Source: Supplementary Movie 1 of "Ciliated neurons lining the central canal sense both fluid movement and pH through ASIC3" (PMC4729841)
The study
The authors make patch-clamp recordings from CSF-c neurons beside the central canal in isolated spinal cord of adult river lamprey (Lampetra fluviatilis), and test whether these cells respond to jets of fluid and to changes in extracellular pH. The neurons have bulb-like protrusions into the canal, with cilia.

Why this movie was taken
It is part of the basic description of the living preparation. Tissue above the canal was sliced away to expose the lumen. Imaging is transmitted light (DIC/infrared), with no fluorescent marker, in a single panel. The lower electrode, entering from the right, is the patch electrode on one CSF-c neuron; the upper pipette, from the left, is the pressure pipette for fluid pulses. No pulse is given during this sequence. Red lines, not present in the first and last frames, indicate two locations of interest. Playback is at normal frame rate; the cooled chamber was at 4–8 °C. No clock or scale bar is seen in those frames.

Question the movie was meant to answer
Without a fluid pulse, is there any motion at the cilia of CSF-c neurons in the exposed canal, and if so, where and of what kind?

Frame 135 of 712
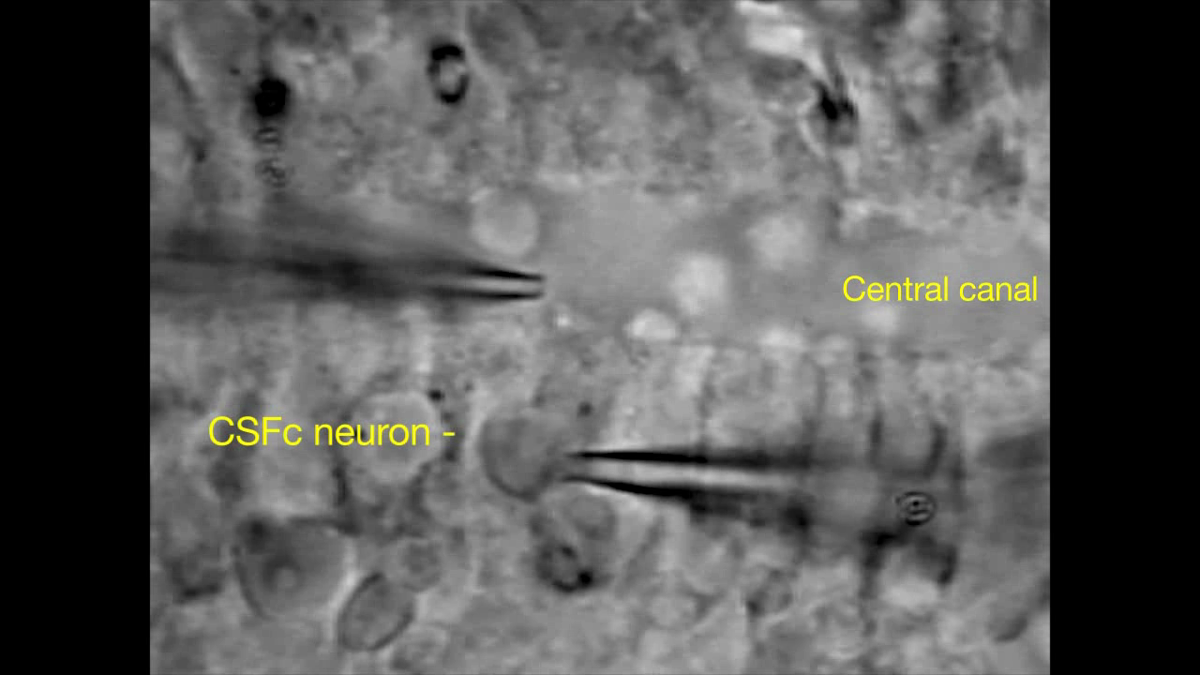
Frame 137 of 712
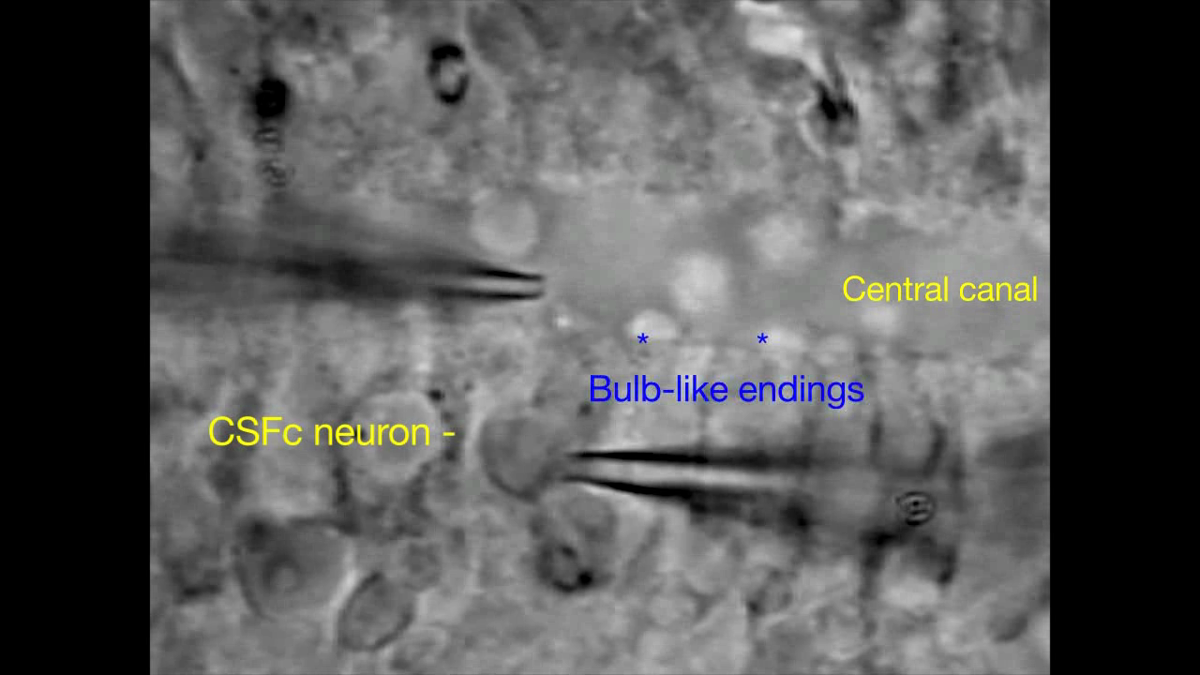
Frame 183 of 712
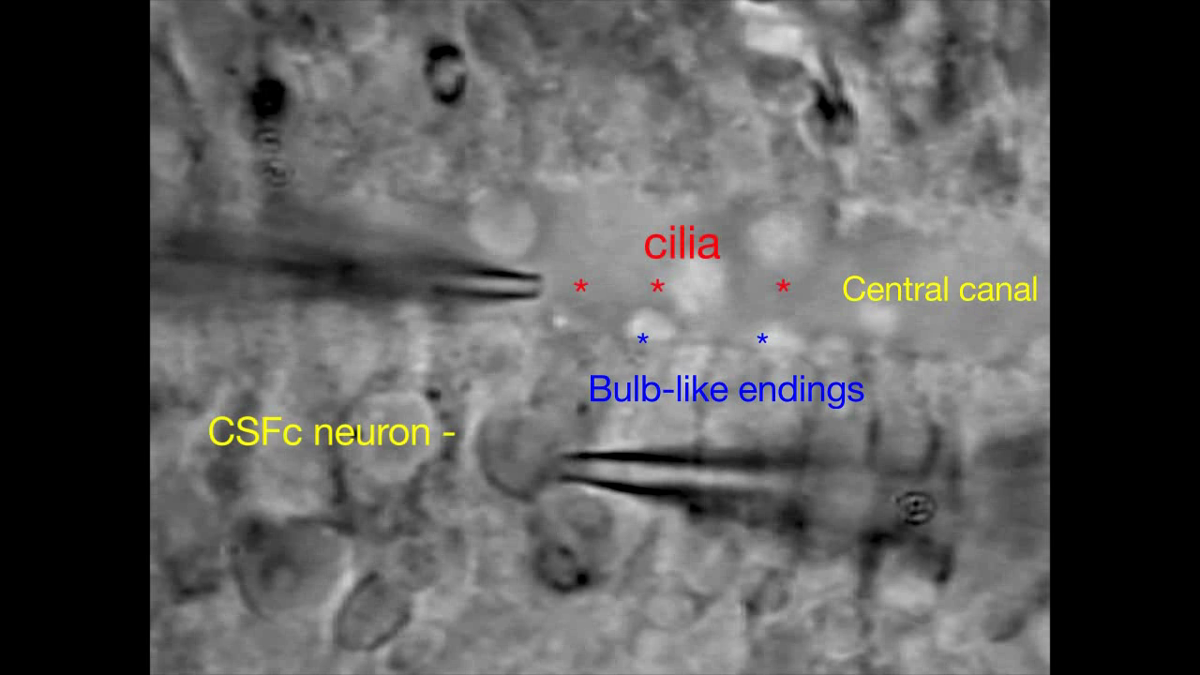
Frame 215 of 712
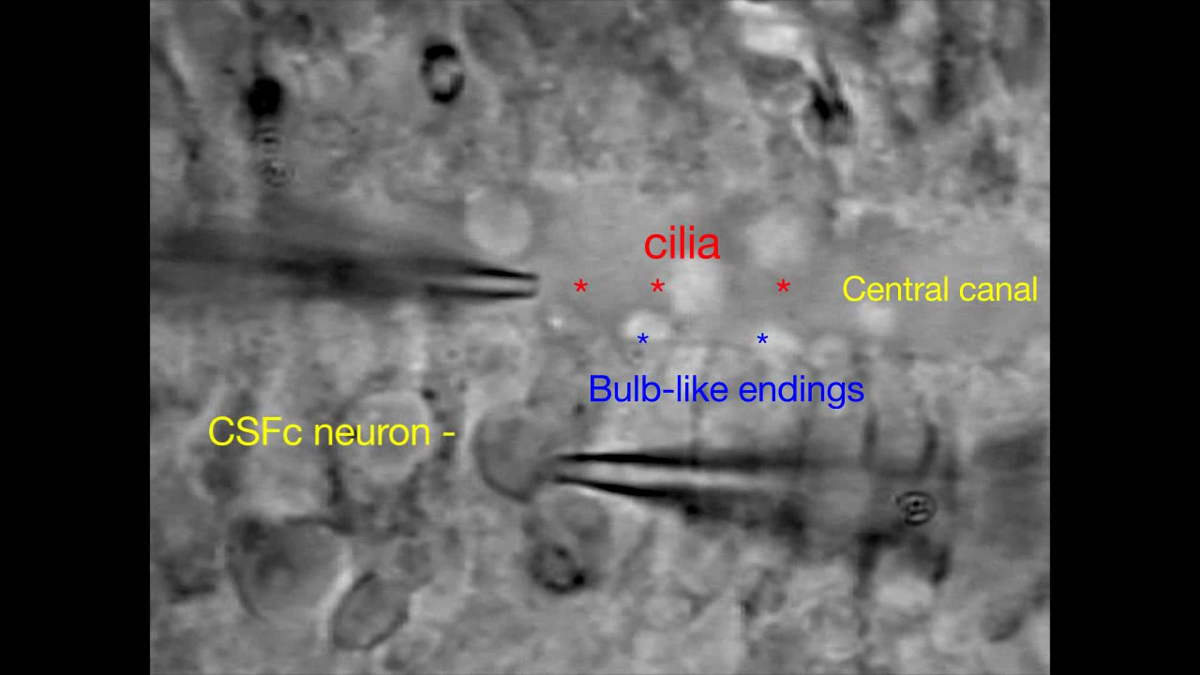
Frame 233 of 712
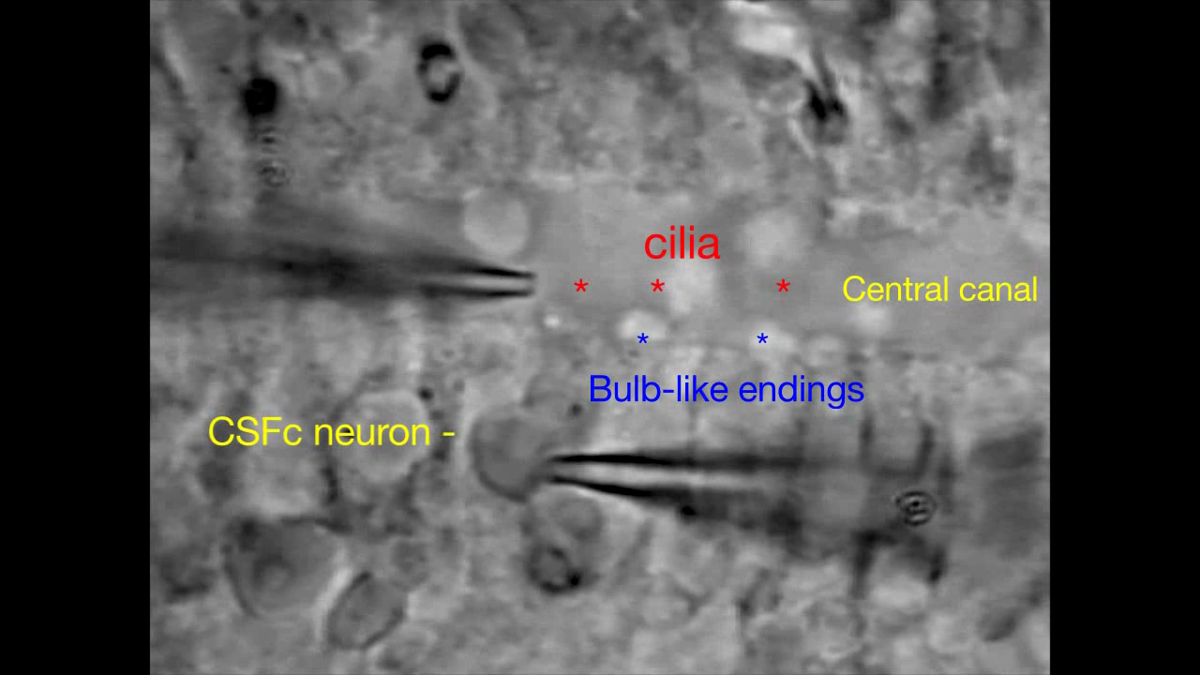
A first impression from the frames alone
Recurring one-way sweep beside a fixed bulb, without a fluid pulse. In my frame-by-frame notes a small dark fleck passes over this ending and down toward the wall, away from the pressure pipette. Each sweep crosses about a quarter of a soma's width in six to eight frames (for example 79-85, 117-123, 131-137, 505-509). Outward passes outnumber reversed ones about four to one, at a median of 12 frames apart but unevenly. The bulb, wall and patched soma do not move with it, so tissue drift cannot produce it. That spontaneous movement exists is what the movie was made to ask; the direction bias, uneven pacing and missing return stroke go further. The best reading is a cilium with an asymmetric or out-of-plane stroke. A return out of focus, or small debris caught in a local eddy, would also fit. No whole shaft was resolved, and the sparse contact sheets alone cannot show the stroke.

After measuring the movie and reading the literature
One cilium site appears to sweep one way
Beside one nerve-cell bulb in the lamprey spinal canal, a small dark spot sweeps mostly one way near the start and end of the movie with no fluid pulse, probably part of a beating cilium whose return is not seen; the paper already reports that these cilia move, but not the direction.

CSF-contacting neurons push a ciliated bulb into the spinal canal. The authors filmed spontaneous cilium movement and say two places with beating cilia are marked. The first reader added that at the second marked bulb a dark fleck sweeps outward repeatedly with no visible return.

What could not be tested comes first. There is no second movie, only alternate frames were available, and there is no motor block or second focal plane. The cause of the sweep is therefore inferred.

The fleck is real. It is a compact dark spot crossing the bulb's right shoulder, moving right and down. In two of four long stretches, frames 5-183 and 529-697, motion along its path is one-way (0.27 and 0.28; z 7.6 and 8.5). A direction chosen early predicted the late part at this site, and at none of six other moving sites. Outward steps outnumber backward ones 29 to 7 in these stretches, close to the reader's four to one.

Several measurements narrow the claim. The bias is missing in frames 183-413 and 413-525, where a weak motion across the path appears instead. In eight shorter windows only one, 613-691, clearly exceeds every control (z 4.4); the early ones are moderate (z 2.4-2.6). Some control lines also show small directional values, up to 0.10 in the positive stretches. Focus loss does not explain the gap by the measure used.

The pacing is unsafe. The reported median of 12 frames equals the file's compression cycle. Late events come every 10-20 frames, median 14, but cluster in that cycle. Compression affects how well the fleck is seen; it does not create the direction, which is strongest across the keyframe and exceeds a phase-preserving null.

A beating cilium with one phase in focus is the likeliest cause, about 60%. An apparent slow sweep from a faster, aliased beat is next, and a bias that comes and goes would suit it; zebrafish canal cilia beat at 12-38 Hz. A trapped particle is possible. No shaft was resolved, and the cilium may belong to a neighbouring cell.

The paper reports the movement but, in the text and Figs 1, 2, 7, 8 and supplement opened, no direction or timing. Beating CSF-c cilia were filmed in zebrafish (PMC4786674), and motile-type cilia were found on lamprey CSF-c neurons (PMC8809891). What remains new is a partial direction bias at one site in one preparation: ordinary biology, modest interest.

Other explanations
1. Faster beat aliased by video and by 2-frame decoding: direction and slow pace only apparent. About 22%. For: zebrafish canal cilia beat at about 12 Hz or 32-38 Hz; apparent cycle is only 6-7 kept samples; a bias that comes, goes and changes axis fits drifting phase. Against: compact fleck in single frames; lamprey at 4-8 C should beat slower (inference). Still a cilium. Untestable here.
2. Debris trapped in, or carried by, an eddy from neighbouring cilia. About 12%. For: other spots move nearby, for example around (830,265); open-lumen lines show weak directional signal in some stretches. Against: same short path in both stretches, and 0 of 6 other sites keep a direction.
3. Compression artefact (content carried between keyframes, then reset). About 4%. For: phase locking. Against: outward signal is strongest ACROSS the keyframe (0.56) and exceeds a phase-preserving null in both stretches (0 of 500 each).
4. Tissue drift or pipette leak. About 2%. Drift is slow; a leak should give neighbouring sites one direction (not seen).

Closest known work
Nearest: PMC4786674 (opened): zebrafish CSF-cN carry one 9+2 motile kinocilium, with movies of it beating in vivo and in vitro. Same: spontaneous beating of a CSF-c neuron's cilium. Differs: species, identified cell. 
PMC4729841 (source, opened): same movie and spontaneous beating; no direction or timing found.
PMC8809891 (opened): same lamprey cell classes; motile 9+2 cilia in 20/20 dopaminergic and 10/70 somatostatin neurons; structure, no beat analysis in passages read.
PMC10617989 (opened): zebrafish canal cilia, caudally biased, about 12 Hz.
PMC6989091 (opened): canal cilia caudally tilted, 32-38 Hz, some slower and irregular.
PMC6143598 (opened): states that CSF-cN have a motile cilium.
PMC6197291 (abstract opening only): tracheal cilia whose effective and recovery strokes differ in height, a precedent for a return leaving the plane.
Left as new: only a measured outward bias at one site in adult lamprey, in part of one movie.

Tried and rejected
Flow map by local cross-correlation: too noisy to show a stream. Strict tracker: 8 sweeps only. Early template count spoiled by label text in a control region (threshold 9.1), leaving 2 early events. Registration not applied to kymographs because the two tissue patches disagreed by about 2 px in the middle stretch. Defocus as the reason for the mid-movie loss: two gradient measures did not fall, so not supported. Single-point spectra: broad peaks around 11-14 frames at several sites, not distinct from the 12-frame compression cycle. Autocorrelation: one weak early peak at 14 frames (0.27 against a limit of 0.21), none late. Triggered averages contain label stars away from the fleck. Angle scan in eight windows: bias strong in one, moderate or weak in others.

